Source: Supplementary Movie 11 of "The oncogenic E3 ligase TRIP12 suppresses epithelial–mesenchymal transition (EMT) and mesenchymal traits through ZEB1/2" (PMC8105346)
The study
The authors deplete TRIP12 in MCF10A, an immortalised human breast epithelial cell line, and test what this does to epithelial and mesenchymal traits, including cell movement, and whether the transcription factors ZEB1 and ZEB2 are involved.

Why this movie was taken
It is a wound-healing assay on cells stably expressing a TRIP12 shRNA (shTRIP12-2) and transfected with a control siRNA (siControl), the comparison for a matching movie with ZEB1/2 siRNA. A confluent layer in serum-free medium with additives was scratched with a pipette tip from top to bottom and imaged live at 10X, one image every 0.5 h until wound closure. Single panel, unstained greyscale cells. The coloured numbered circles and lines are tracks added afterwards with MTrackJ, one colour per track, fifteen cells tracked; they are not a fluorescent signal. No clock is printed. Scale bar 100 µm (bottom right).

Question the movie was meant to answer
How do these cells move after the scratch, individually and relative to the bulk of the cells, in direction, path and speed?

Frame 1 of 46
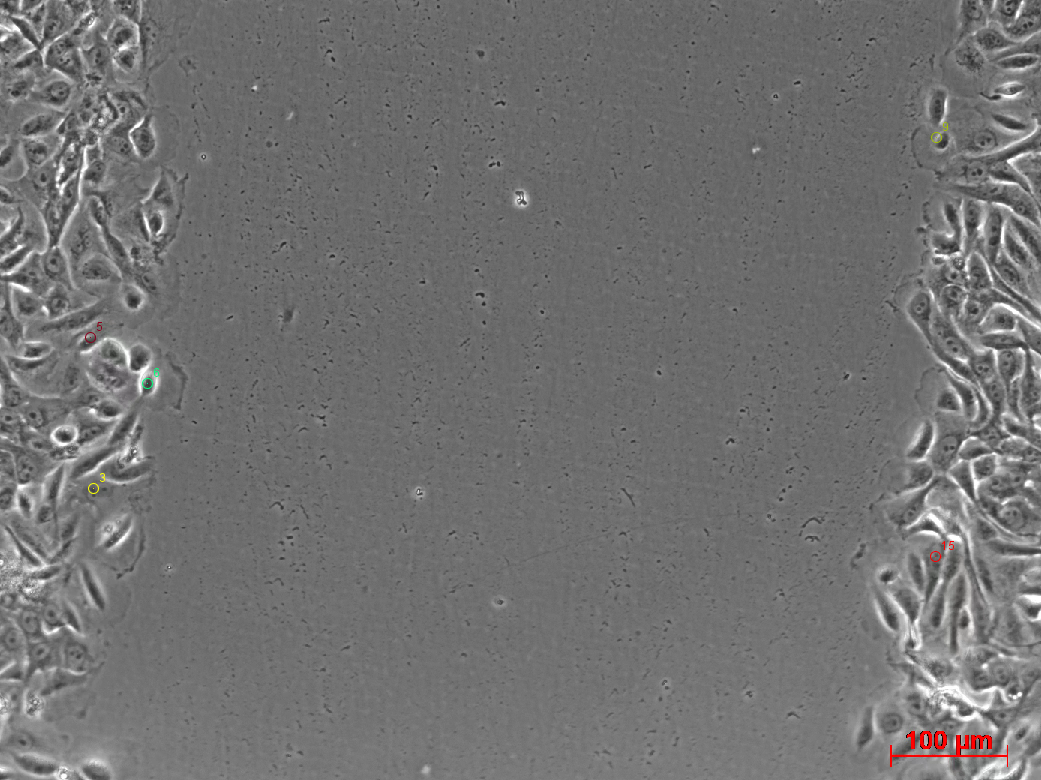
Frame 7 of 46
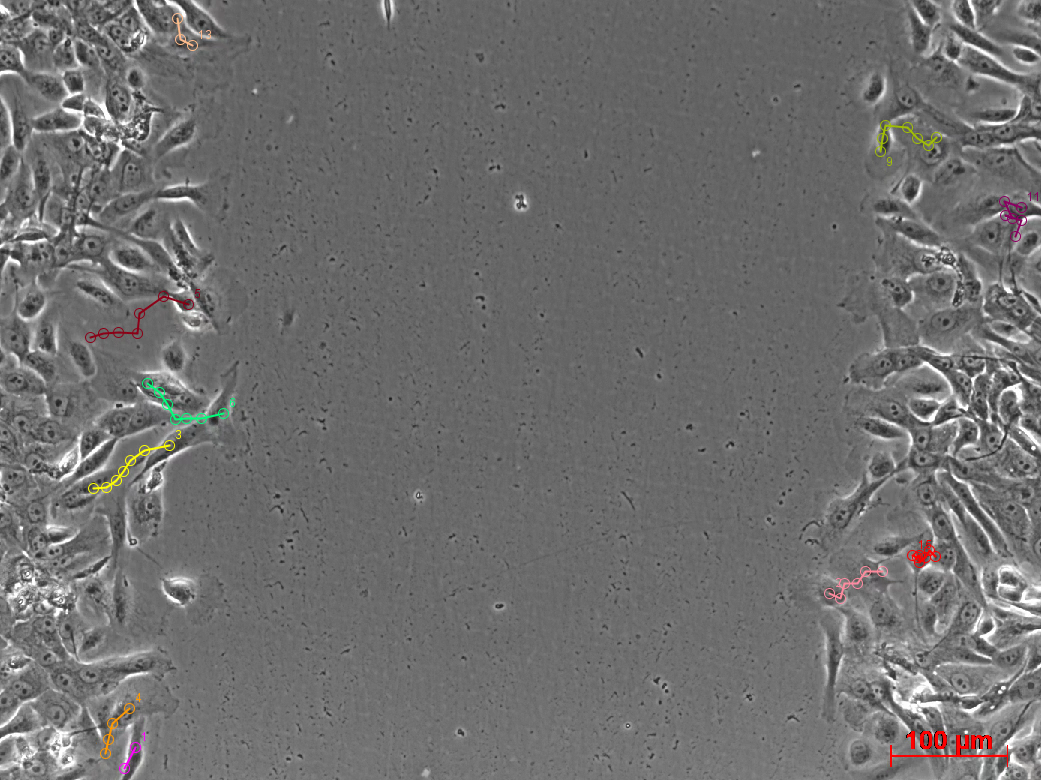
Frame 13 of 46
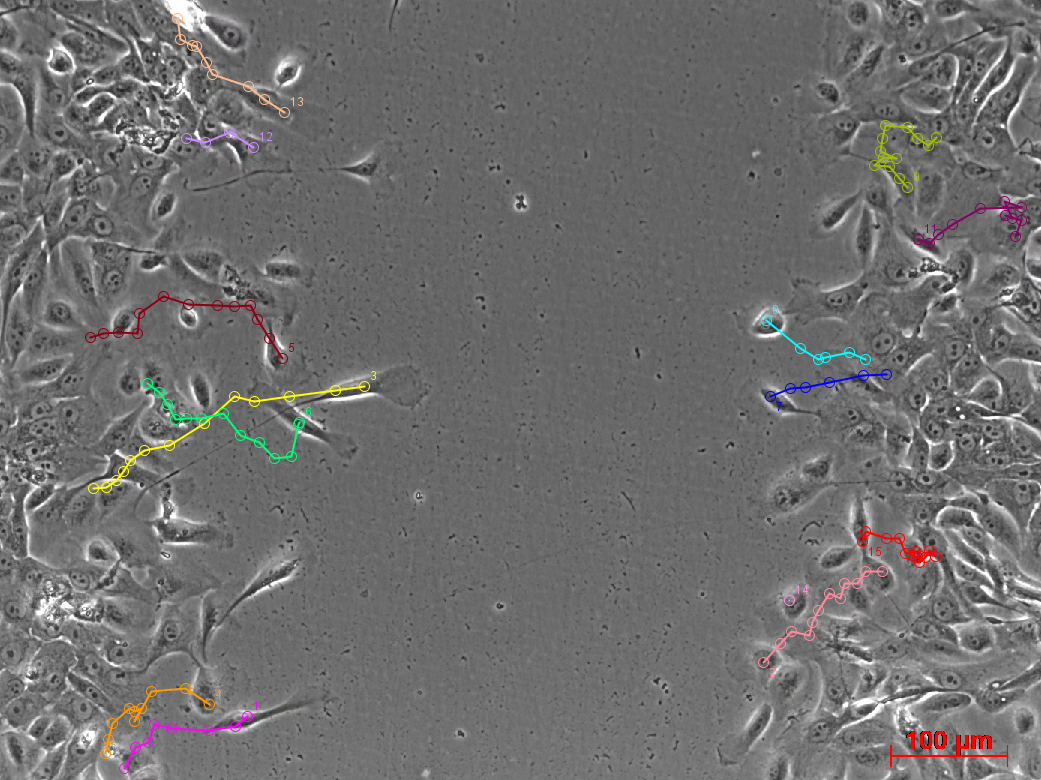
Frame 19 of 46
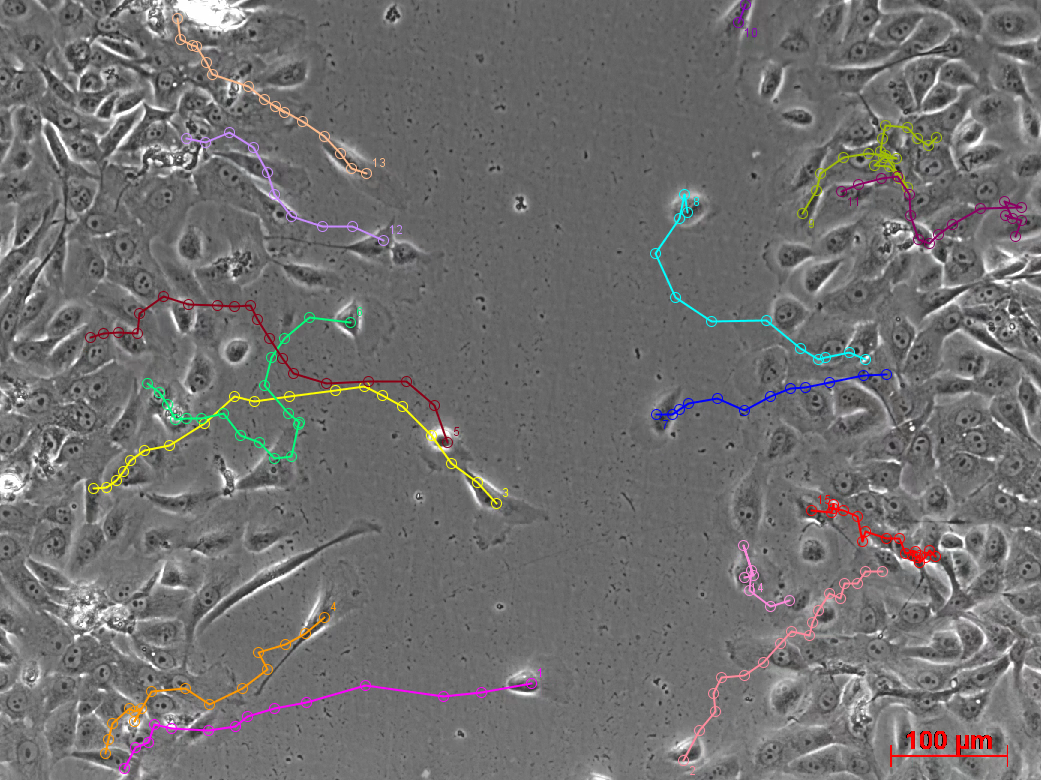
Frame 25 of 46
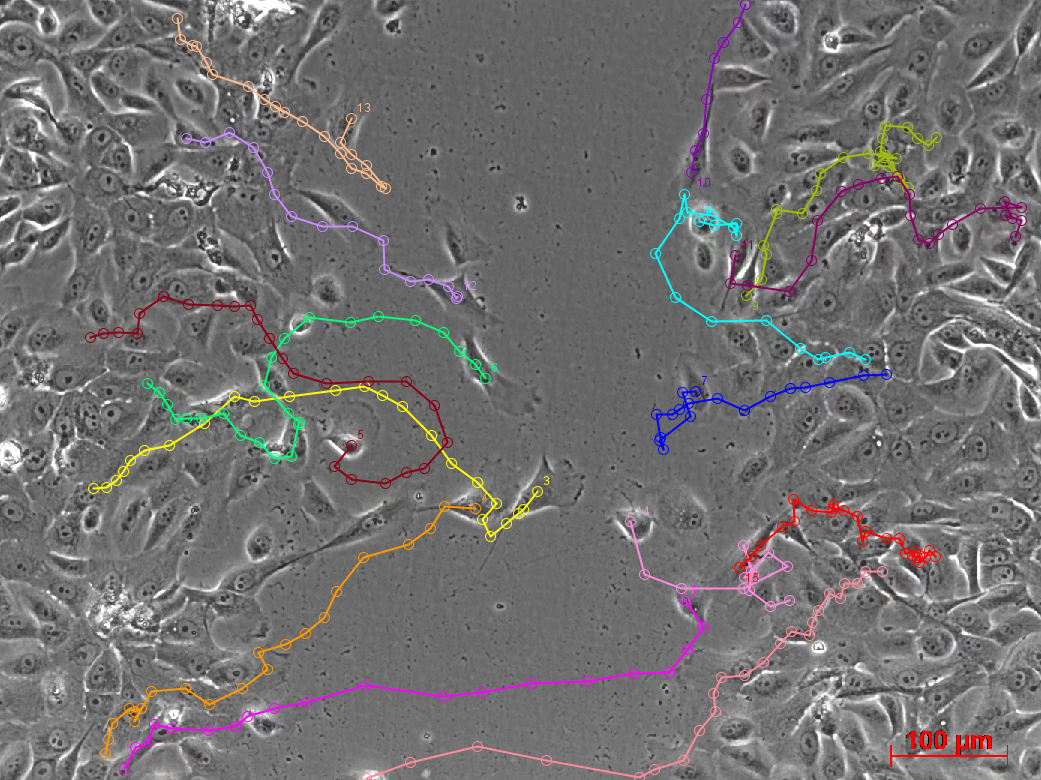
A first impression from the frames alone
Passive bodies riding on the sheet show slow, steady bulk flow beneath the erratic single-cell motility. Seen: the bright cluster drifts almost only wound-ward, by roughly 130 µm over the movie (about 0.1 µm/min by eye). A separate bright body that never divides drifts about 70 µm from frame 19 to 46 (about 0.09 µm/min). A clump at the top edge, by the start of cell 13's track, moves the same way in frames 13-25. None of them loops or reverses. Inference: if these are dead or extruded cells carried by the layer, they report the bulk the question asks about. The sheet would then still flow coherently at about a sixth of the mean tracked-cell speed, so TRIP12-depleted cells would combine a cohesive, slowly expanding rear with a scattering front. The notes describe the cells as loosely coupled individuals throughout, which may hold only near the margin.

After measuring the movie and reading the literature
Debris drifts slowly along with the cell layer
In one wounded breast-cell layer, six of six tracked clumps of dead-looking material drifted slowly toward the wound along with the cells around them, showing a shared drift, while neighbouring cells were only weakly coordinated beyond it.

Cells far behind a wound edge usually advance too. Does this persist in TRIP12-depleted MCF10A cells, whose edge cells loop and scatter, and does debris show it?

What failed comes first. The rear is not shown to be cohesive: once the common drift is removed, velocities correlate at 0.18 by 37 µm and 0.09 by 52 µm, about one cell and near the method's resolution. That largely meets a refutation test the reader set. Coherent flow is also absent from the other field with the same shRNA: order 0.29-0.30, and 2 of 4 deep live tracks wound-ward. Bodies were not tracked in other fields. And bodies do reverse: the round body arcs up and down, and 4 of 6 take 7-24% backward steps.

What holds is the drift. Movie 9 is the same recording without painted tracks. Specks on the dish stay within 0.4 px in the wound axis. Six of six tracked bodies move net wound-ward, 41-160 µm at 0.08-0.17 µm/min; the one on the right sheet moves opposite to the five on the left, so the stage is not responsible. The top-edge clump left the frame and is not counted.

The bodies follow their surroundings. Pooled steps track cells 40-90 µm away (r 0.54 and 0.44; 0 of 1000 shuffles), though two bodies show little along the wound. They reveal nothing hidden: velocimetry gives 0.125-0.18 µm/min in 8 of 8 depth bins, and 96% of 26 trackable interior nuclei drift wound-ward, median 0.137 µm/min (a selected sample).

The rear is calmer: on the left, fluctuation falls from 0.36 to 0.20 µm/min, but order rises only from 0.56 to 0.66. Across fields, interior order is 0.80-0.83 in control, 0.86-0.89 with ZEB1/2 knockdown, 0.61-0.68 here and 0.57-0.59 in the TRIP12 rescue. Net drift is wound-ward in all 4 other fields. With one field per condition, treatment and batch cannot be separated.

The paper calls these tracks messy and plots dislodged cells and tracked-cell speed, not bulk flow. Bulk drift is one fifth to about 0.3 of its 37 µm/h, near the reader's sixth, though this compares net drift with path speed. Net advance with disorder in MCF10A layers is known (nearest opened: PMC9943065; also PMC9820126).

Seen: drift, following of neighbours, short correlation. Untested: that the bodies are dead, what gives cells a shared direction, and any role of TRIP12 or ZEB1/2 in it. A real but ordinary result.

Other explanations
1. Stage or focus drift: excluded, under 0.01. Opposite sheets move oppositely and specks are fixed in x.
2. Cohesive, mechanically coupled rear with a scattering front: about 0.2. For: fluctuation falls rearward, debris and nuclei follow cells 40-90 µm away (nuclei 0.32 and 0.48, bodies 0.54 and 0.47), late rear cells look cobblestone. Against: same-frame point-versus-ring correlation after removing the side mean is 0.14 and 0.17 here (control 0.18 and 0.19, siZEB1/2 0.22 and 0.27, rescue 0.09 and 0.02, other shTRIP12 field -0.03 and 0.03), and correlation spans about one cell.
3. Loosely coupled cells sharing a wound-ward bias (free space or density): about 0.5 as the source of the drift. It overlaps with the best explanation, which says only that bodies are carried. For: mean drift with short correlation. Untested: no density or force measurement, so bias and weak coupling cannot be separated.
4. Bodies are live crawling cells: about 0.05-0.1. Granular or refractile, no protrusion seen, follow neighbours. B opens and darkens by frame 46, so its state is uncertain.
5. Bodies reveal a flow distinct from that of live cells: not supported. Tracked interior nuclei move likewise.

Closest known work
PMC9943065 (selected passages opened), nearest: MCF10A monolayers after nuclear export inhibition, PIV. Disorder and backtracking rise while net velocity can persist, depending on stiffness. Same: cell line, net advance alongside disorder, mixed epithelial-mesenchymal state. Differs: drug, gels, no TRIP12 or debris.
PMC9820126 (selected passages opened): MCF10A wounds with PIV and order maps. ZFHX3 knockout (partial EMT) flows in multiple directions with equal front and rear speeds; PTEN knockout is more directed. Same: assay, cell line, EMT-linked disorder. Differs: genes, no debris tracers.
Not opened, openings only: PMC5990758 (monolayer velocity far behind the front), PMC12884785 (MCF10A wound-assay regulators). One search for debris as passive tracers gave no match.
What is left as new: the measured residual drift, and debris following neighbours, in one TRIP12-depleted field.

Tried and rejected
First PIV returned no output and was replaced (then 16, 17). First body tracker slid along A and swapped F for a nucleus, so bodies were re-seeded. Rejected: stage drift; 'bodies never reverse'; a cohesive rear as proven.
Limits: live tracks are few and selected (34 of 1176 seeds in movie 9; 9 of 686 in movie 2). PIV search ends near 20 µm per frame, so fast front cells are under-read. PIV windows overlap, setting a floor on correlation length. Sampled points are not independent.
Not run: bodies in other fields, viability, density, replicate fields. The half-hour interval is taken from Methods for all movies.

